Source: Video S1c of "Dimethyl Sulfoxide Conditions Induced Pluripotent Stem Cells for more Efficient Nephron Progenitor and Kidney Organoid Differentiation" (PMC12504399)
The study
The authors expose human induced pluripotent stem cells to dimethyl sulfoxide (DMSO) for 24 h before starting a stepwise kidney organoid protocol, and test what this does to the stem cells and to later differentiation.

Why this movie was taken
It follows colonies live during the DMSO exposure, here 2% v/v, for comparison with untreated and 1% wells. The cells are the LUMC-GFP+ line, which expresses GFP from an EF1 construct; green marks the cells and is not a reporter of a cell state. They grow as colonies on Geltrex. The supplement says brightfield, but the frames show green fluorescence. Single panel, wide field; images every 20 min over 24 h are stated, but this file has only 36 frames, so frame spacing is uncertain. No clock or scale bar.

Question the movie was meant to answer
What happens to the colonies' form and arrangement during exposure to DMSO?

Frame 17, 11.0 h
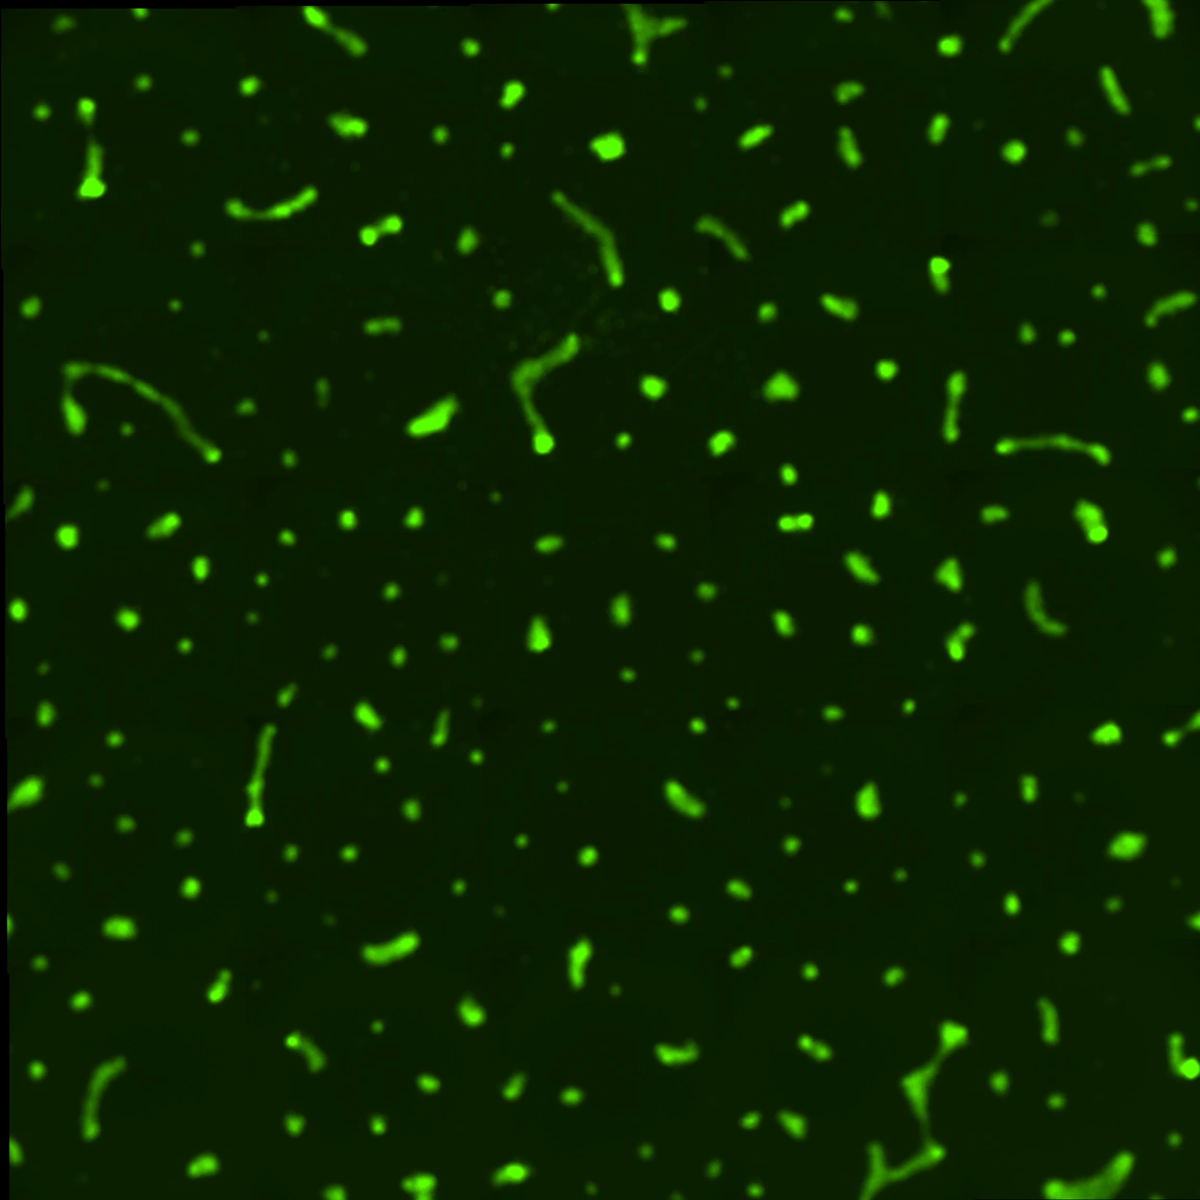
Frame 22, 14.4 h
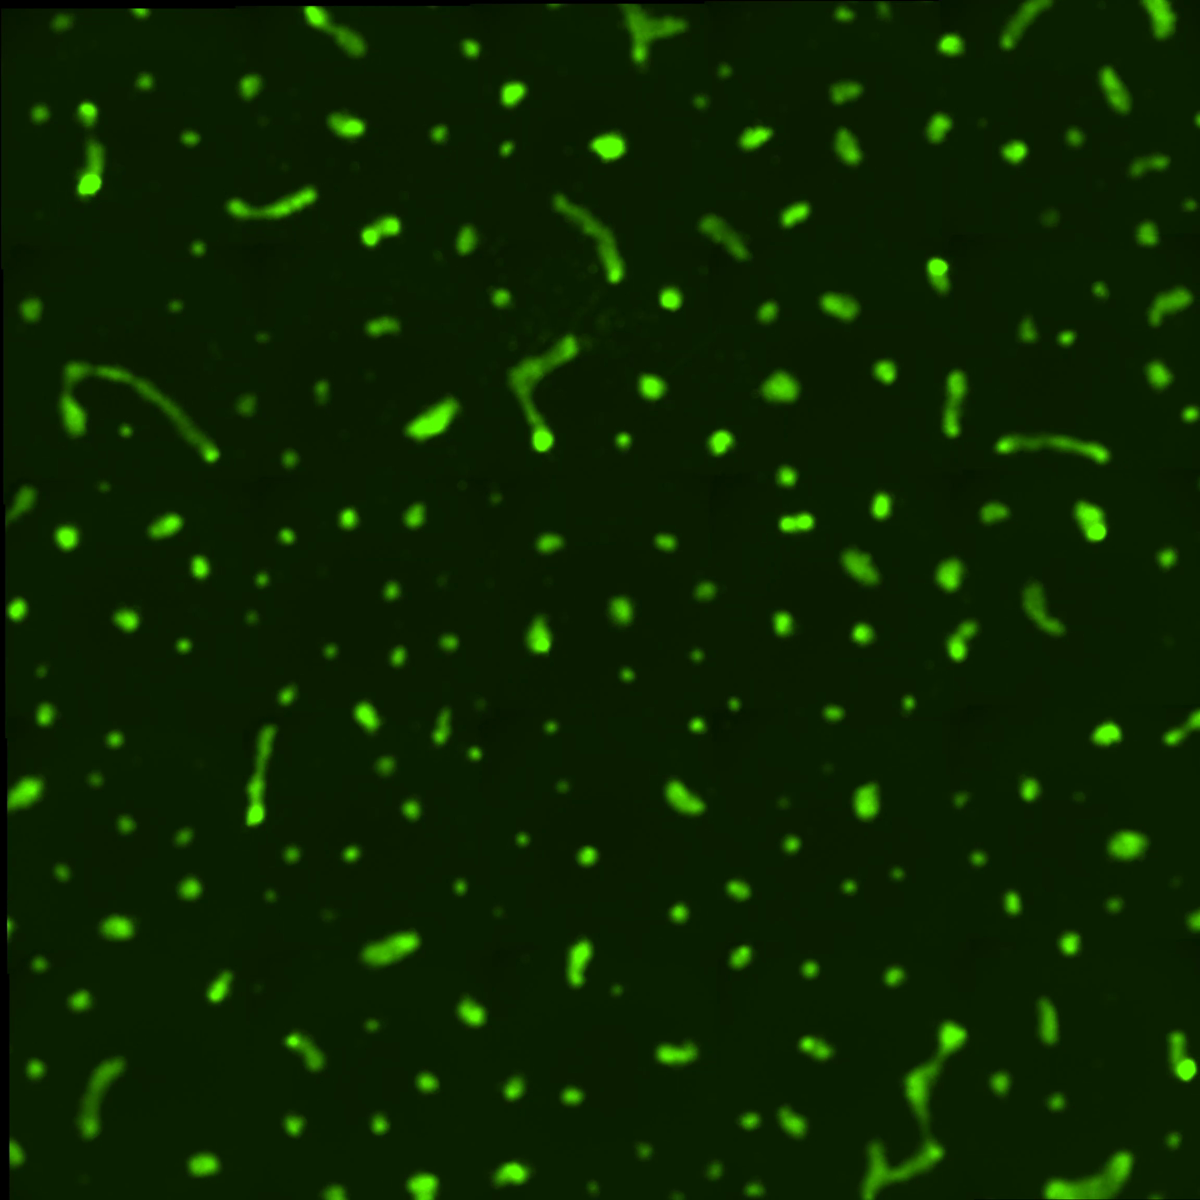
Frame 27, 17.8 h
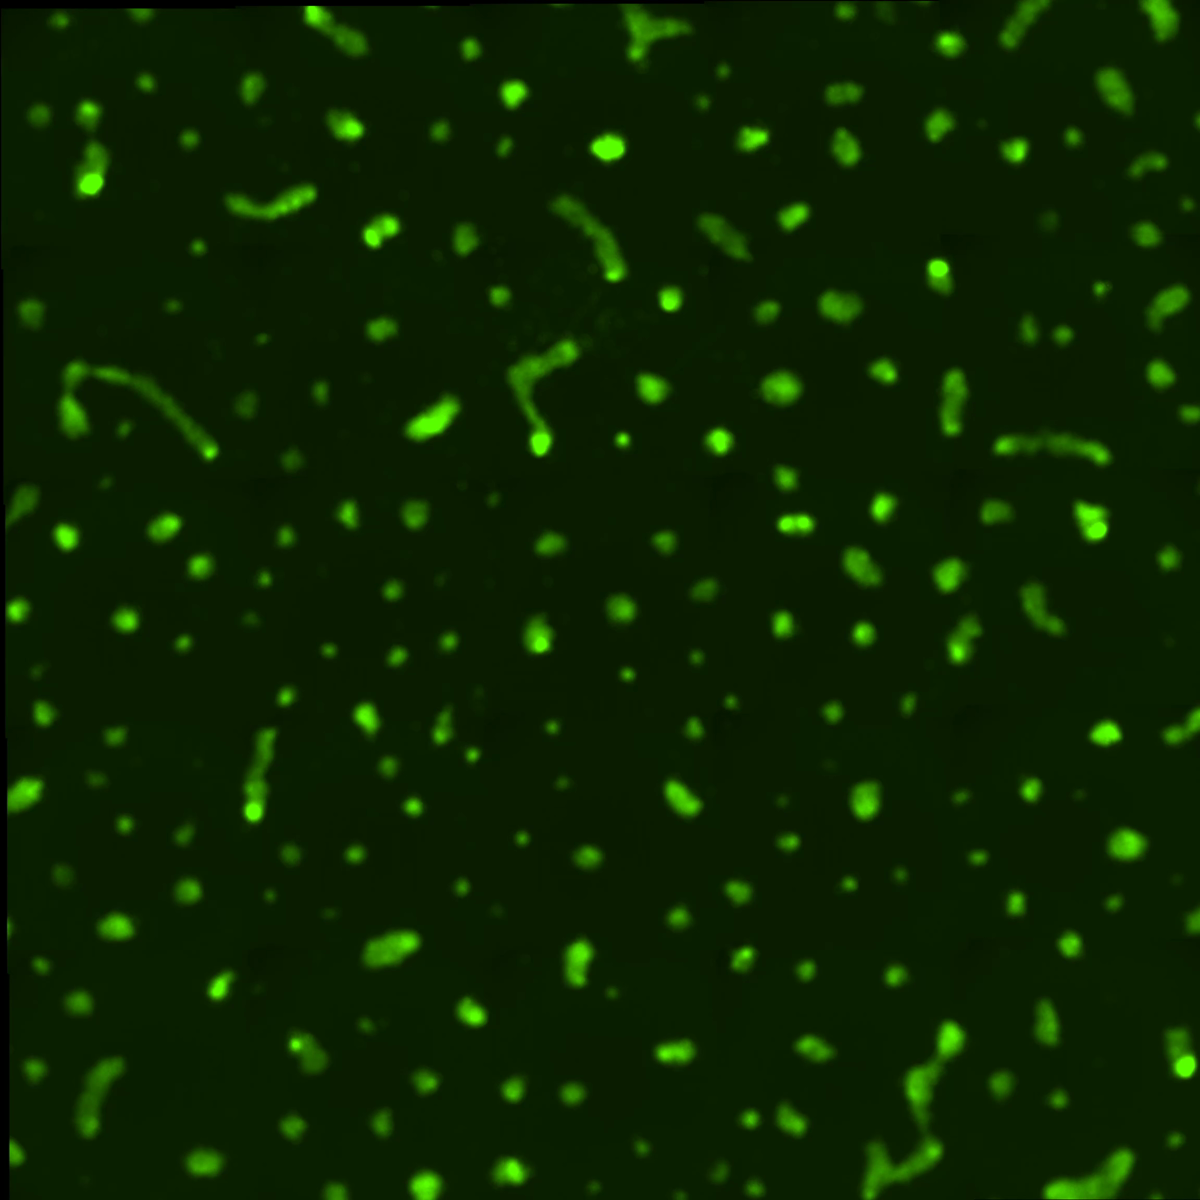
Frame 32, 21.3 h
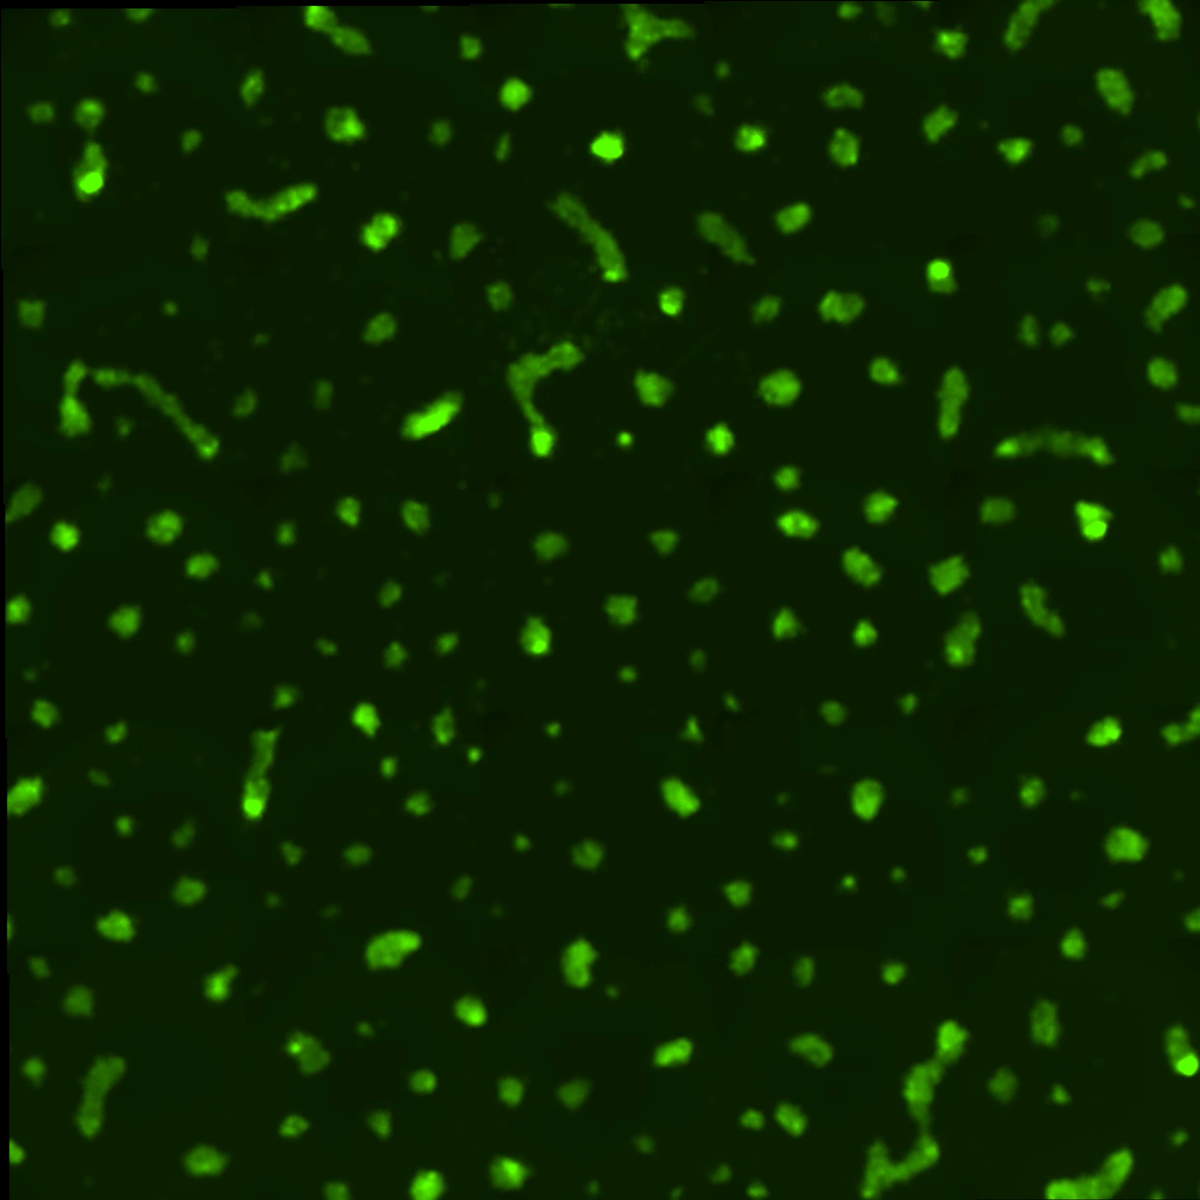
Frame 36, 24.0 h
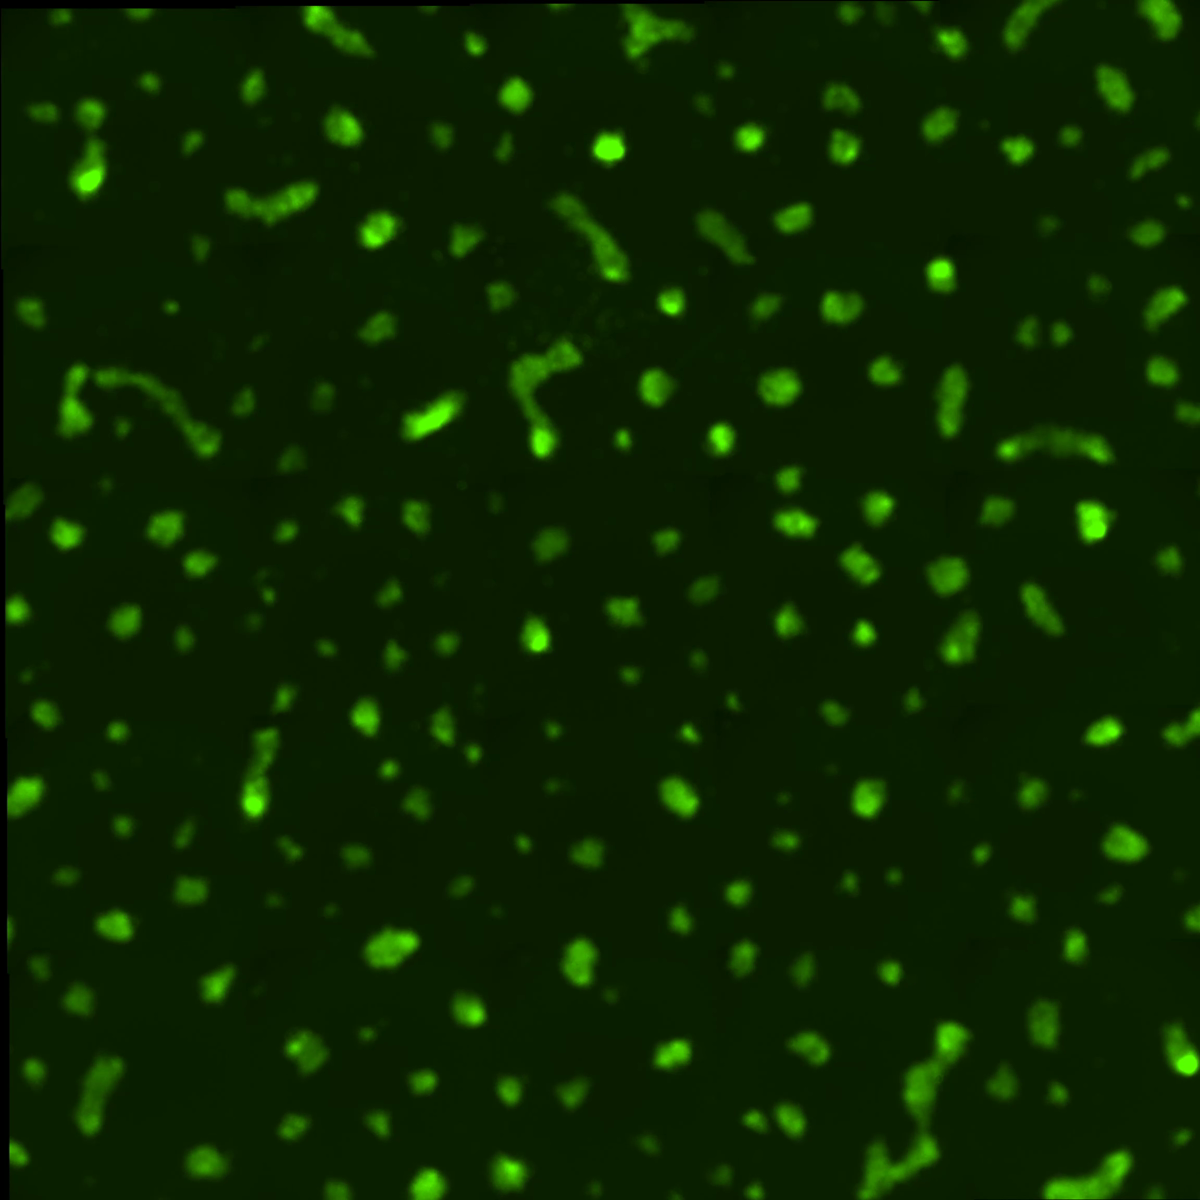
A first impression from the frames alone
Recovery seems to depend on colony compactness: dim small islands re-spread, dense masses do not. Several small islands beside the arch become wider and dimmer from about 14 h and later show angular margins. The nearby bright elongated colony, which condensed from a broad angular island in the first 3 h, stays intense, narrow and sharply bounded to the end. All share the same medium, so a local state must set the outcome. Cells in a multilayered mass probably have fewer basal contacts with Geltrex and more cohesion, which could lock in a condensed state. That threshold idea is inference. It would matter for DMSO priming because one well would then hold two mechanically different colony populations.

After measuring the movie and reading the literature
Dense stem-cell clumps mostly re-spread too, just less
In the likely 2% DMSO well, 165 of 173 measured stem-cell colonies spread again by more than a fifth in the second half of the movie, including 34 of the 35 brightest; by a stricter outline 9 of those 35 barely changed, but brightness clipping in the file prevents a clean answer for them.

Three tests are missing. Cell height was not imaged here, the brightest colonies are clipped, and the paper's 24 h panel was compared by eye only. What follows concerns one well, thought to be 2% DMSO.

Its colonies shrink sharply, then expand again. The first reader saw small dim islands recover while a dense bright colony stayed compact, and proposed that compactness locks a colony. The contrast between those examples is real; a general rule is not shown.

The 18 islands near the arch roughly doubled their half-maximum area and lost about 40% of peak brightness while the field's summed GFP rose, so the same label covered more ground. The bright colony grew only x1.11 by that outline. Its peak is pinned by clipping, and at a fixed threshold it grew by a third.

At fixed threshold 165 of 173 colonies expanded by more than 20%, including 34 of the 35 brightest. By half-maximum, 9 of those 35 fell short against 3 of 138 others. That second count supports the reader. Gains by brightness fifth form an arch, 1.65, 1.89, 2.17, 1.84, 1.54, without a threshold, and refocusing tests agree. In 1% DMSO the relation reverses: 34 of 35 of the brightest expand, against 13 of 35 of the dimmest. Artificial clipping of that movie reduced the brightest colonies' apparent gain but did not turn it into the 2% pattern, so clipping may not explain the whole tail. Geometry alone fails too, since edges advanced faster in larger colonies. Larger colonies re-expand slightly later (rho 0.29), and in brightfield 2% one large mass disperses last; untreated brightfield shows no comparable condensation. Colonies there look granular, so death may contribute.

The control's colony count and perimeter at frame 36 match the paper's curves near 12 h, so the movie probably stops halfway. At 24 h in Fig. 2a this field shows small islands round and bright and the elongated colony as a short oval.

I conclude that re-spreading is general in this well, weaker or later in some of the brightest colonies. Why is untested: thickness, basal contacts and cohesion were not measured, though the paper shows taller colonies after DMSO. The paper plots the averaged transient without discussing it; Fig. S5 could not be displayed. Active-wetting theory already ties spreading to cluster size, in the other direction. Only the per-colony counts are new.

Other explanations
1. Compactness threshold or lock-in (first reader), about 12%. FOR: 9 of 35 brightest colonies by half-max; the clipping simulation did not explain the downturn; reduced edge advance there. AGAINST: 34 of 35 expand at fixed threshold, inverted U, reversed in 1%, no visible threshold, similar look at 24 h in Fig. 2a. A threshold reached only at 2% is not excluded.
2. Wholly display artefact (clipping plus defocus), about 10%. FOR: 62 of 173 clipped; clipping lowers apparent gain (2.18 to 1.57). AGAINST: angular margins visible, survives focus tests, and the simulation gave no downturn.
3. Pure perimeter-to-area geometry for the lag of large colonies, about 15% as the whole reason. FOR: at fixed threshold edge advance does not fall in bright colonies (1.40, 2.60, 3.13, 3.74, 3.73 px by peak fifth). AGAINST: advance is not constant, it rises with brightness and size (rho 0.61, 0.65), and by half-max it falls in the top fifth. Geometry alone therefore fails.
4. High-GFP cells rather than thick masses, about 5%. AGAINST: the bright colony rose from peak 94 to clipping while its area fell from 2899 to 1709 px. FOR: its starting density was already at the 86th percentile.
Percentages are judgements and rival 3 overlaps the best explanation.

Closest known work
Nearest is the source, PMC12504399 (opened): same wells, DMSO compaction and the averaged transient. Left as new: only the per-colony counts.
PMC8786814 (opened at passages): active-wetting theory; size sets spreading or retraction through traction against contractility. Same: size dependence. Differs: clusters above a critical size expand, opposite to the proposal; 3D masses excluded.
PMC6291069 (opened at passages): 24 h 2% DMSO on human pluripotent cells through Rb; passages read hold no spreading time course.
Openings of abstracts only, not opened: PMC12442610 and PMC11908352 (active wetting of tumour spheroids); PMC5036041 (live stem-cell colony morphology method); PMC5428320 (hiPSC focal adhesions lost then restored after an E-cadherin blocker).
No paper found in the searches tests DMSO re-spreading against colony compactness.

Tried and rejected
Threshold sought with three area measures against peak, density, total GFP, starting area, compaction and elongation: none seen in 2%. Starting density was the strongest predictor and is positive (rho +0.31 fixed, +0.25 effective, +0.07 half-max): denser at the start spread more. Predictors came from frames 15-16 and baseline from 18-20. Clipped and unclipped colonies had similar effective-area fold (log2 0.72, 0.69); among unclipped, brighter spread more (rho +0.44). Sharper-frames and common-blur tests: rho with peak -0.07 and +0.12; but second-moment spread against size in sharper frames was -0.49 in 2%, and also -0.35 in 1% and -0.26 in the control, so larger colonies gain relatively less in all three. Clipping simulation did not create a downturn, against my first view that clipping largely explains the tail. Pure geometry rejected as sole cause. 'Dimming is GFP loss' rejected. Onset is unreliable for clipped knobs (some at frame 7-12). Checks were script errors.

